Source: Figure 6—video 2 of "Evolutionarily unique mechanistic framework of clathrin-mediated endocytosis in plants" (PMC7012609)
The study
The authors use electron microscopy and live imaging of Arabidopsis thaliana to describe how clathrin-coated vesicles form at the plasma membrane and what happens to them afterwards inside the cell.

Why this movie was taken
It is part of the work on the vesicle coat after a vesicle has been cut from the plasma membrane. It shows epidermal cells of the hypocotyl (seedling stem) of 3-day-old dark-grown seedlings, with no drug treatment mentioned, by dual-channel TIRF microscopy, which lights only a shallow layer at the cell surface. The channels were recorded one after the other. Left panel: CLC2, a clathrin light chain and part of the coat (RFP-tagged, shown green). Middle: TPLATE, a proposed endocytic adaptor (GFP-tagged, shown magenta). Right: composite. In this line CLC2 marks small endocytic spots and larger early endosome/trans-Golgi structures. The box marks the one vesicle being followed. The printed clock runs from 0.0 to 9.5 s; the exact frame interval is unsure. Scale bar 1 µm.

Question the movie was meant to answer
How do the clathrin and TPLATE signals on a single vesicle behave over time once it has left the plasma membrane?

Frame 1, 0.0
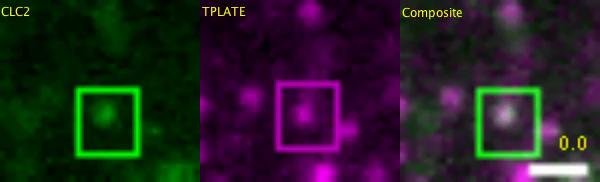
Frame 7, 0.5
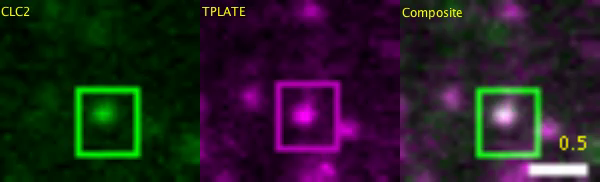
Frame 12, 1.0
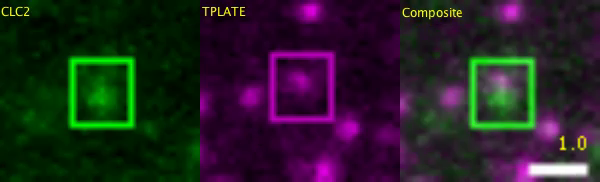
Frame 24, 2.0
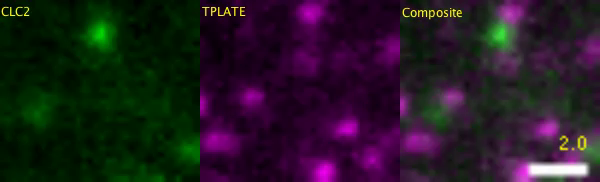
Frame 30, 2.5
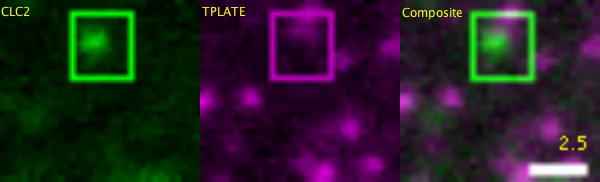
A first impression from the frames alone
A clathrin haze already lies at the vesicle's destination before the vesicle arrives. Seen: at 0.0 and 0.5 s a broad, faint CLC2 patch without a matching TPLATE spot lies within roughly 0.1-0.2 µm of where the compact CLC2 spot appears at 2.0 s. It is hard to see at 1.0-1.5 s. The notes do not use it. Inference: either a deep clathrin body (endosome/trans-Golgi) was at that place and rose into the lit layer, so the 1.1 µm jump is an identity switch, or the vesicle travelled to a clathrin-bearing body and docked or merged there. Either reading changes what TPLATE loss means: the persistent CLC2 might not be the original cage at all.

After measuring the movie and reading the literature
Faint clathrin haze precedes one vesicle's jump
In the single event filmed, a faint clathrin smudge lies near the place where a followed plant vesicle later reappears, but it is at background level one second before the jump, so the movie cannot tell a chance passer-by from docking or a swap of objects.

The tests that would decide this cannot be run here: there are no raw exposures before the clip, no trans-Golgi marker in this line and no photoconverted clathrin. What follows rests on one event.

The movie follows one clathrin-coated vesicle leaving the cell surface. The first reader saw faint clathrin already near the place where the vesicle turns up after a 1.1 µm jump. That is partly right. The haze is seen in 2 of the 4 exposures before the jump. At 0.0 s it is a streak about 0.3 µm away that overlaps a TPLATE-positive pit. Only at 0.5 s is it TPLATE-poor and about 0.1 µm away, where the destination is brighter than 97% of pixels. At 1.0 s the destination is at background and at 1.5 s barely above it, while a dim pit of similar brightness stays constant. Equally bright patches lie near 5-13% of random places.

The cause is untested. A passing clathrin body that overlaps largely by chance remains my leading reading, at about 50%. The old spot vanishes as the new one appears with similar total clathrin, a weak TPLATE patch lies between the sites, and the one later long step that I checked ended where no haze had been.

Several measurements go against that reading. TPLATE and clathrin are about 0.27 µm apart in both exposures before the jump, more than at static pits; sequential recording of a moving vesicle might explain it, but the offset hardly changes. The clathrin spot broadens and its fitted volume rises by half, then falls at the jump. In other movies, sudden clathrin spots often appear where clathrin was seen 1.5-2 s before: 98 of 163 and 115 of 147, against 22% and 27% nearby. Those two movies have no TPLATE channel, so flickering static pits may account for it. With TPLATE-rich spots excluded the excess is smaller, 12 of 40 against 19%, and at stricter brightness it is not distinct from chance.

So docking and an identity switch stay open for this event. The paper does not mention the haze, and Figure 6A omits the exposures at 0.0 and 2.0 s. It does report endosomes collecting vesicles. The paper's general conclusion does not rest on this example: 18 of 20 vesicles are reported to lose TPLATE first, and PMC8691179 found the same order in most of 258 traces. What is new is only a caution about one published track.

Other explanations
1. Identity switch: a clathrin body under the haze rises at 2.0 s and the vesicle vanishes independently. About 20%. For: haze 0.1 µm from the destination at 0.5 s; 1.1 µm jump; CLC2 and TPLATE about 0.27 µm apart at both 1.0 and 1.5 s, while three static pits differ by 0.5-4.3 px (at most about 0.08 µm) over four exposures, so the box may already hold two objects. Against: haze lost by 1.0 s, and it must brighten about fivefold as the old spot disappears. Not tested: no third marker.

2. Docking or merging with a clathrin-bearing body. About 15%. For: the paper reports endosomes collecting vesicles. Against: no body visible at 1.0 s; the new spot is as compact as the first (sigma 7.5/8.7 px vs 8.3/7.1 at 0.5 s); CLC2 rises about 20% from 1.5 s. This does not exclude it: the haze is only about 20% of the spot, so a merger would look the same.

3. The 0.0 s streak is CLC2 of the static TPLATE pit at (110,11), and the 0.5 s patch a separate blob or noise. About 15%. For: overlap at 0.0 s. Against: the 0.5 s peak is TPLATE-poor and about 0.45 µm from the pit, and brighter than 99% of pixels (position chosen after looking).

4. Compression, scaling or box overlay as the whole cause. Unlikely: no box lies there at 0.0-0.5 s.

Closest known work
PMC8691179 (opened) is the nearest other paper: TPLATE-GFP and CLC2-TagRFP in hypocotyl, spinning disk at 12 °C, 258 departure traces from 14 cells; TPLATE left before CLC2 in the significant majority, about 28% ended together. Same: order of loss on departing vesicles. Different: the passages read do not consider clathrin already present at the destination.

PMC7012609 (source, opened): same movie, loss of TPLATE before clathrin, and endosomes collecting vesicles; no haze and no question about this track's identity.

PMC7997971 (not opened; abstract opening only): clathrin zones on the Arabidopsis TGN in live cells. PMC13491243 (not opened; abstract opening only): clathrin at plasma membrane and TGN/EE.

Left as new: only the note that in this one example the track is ambiguous at 0.5-2.0 s.

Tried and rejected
A 12-px maximum at 1.0-1.5 s as evidence that the haze persists: rejected, the drawn box bleeds into it; a small disc was used. A whole-field null in Figure 6-video 1 (57% vs 21%, n=14): replaced by a local null (28% vs 25%, n=25, rank 0.35, interval 0.25-0.45), then by the same background-subtracted filter in three movies. Results depend on filter and threshold, so no single value is decisive. Box-based automatic tracking after 5.0 s locked on the box edge and was not used. Fitted CLC2 volume rises from 59,000 to 92,000 at 1.0 s as the spot broadens, then falls to 63,000 at 2.0 s; this goes against a simple constant vesicle and is reported, while the aperture value (84, 86, 81, 97) does not show it.

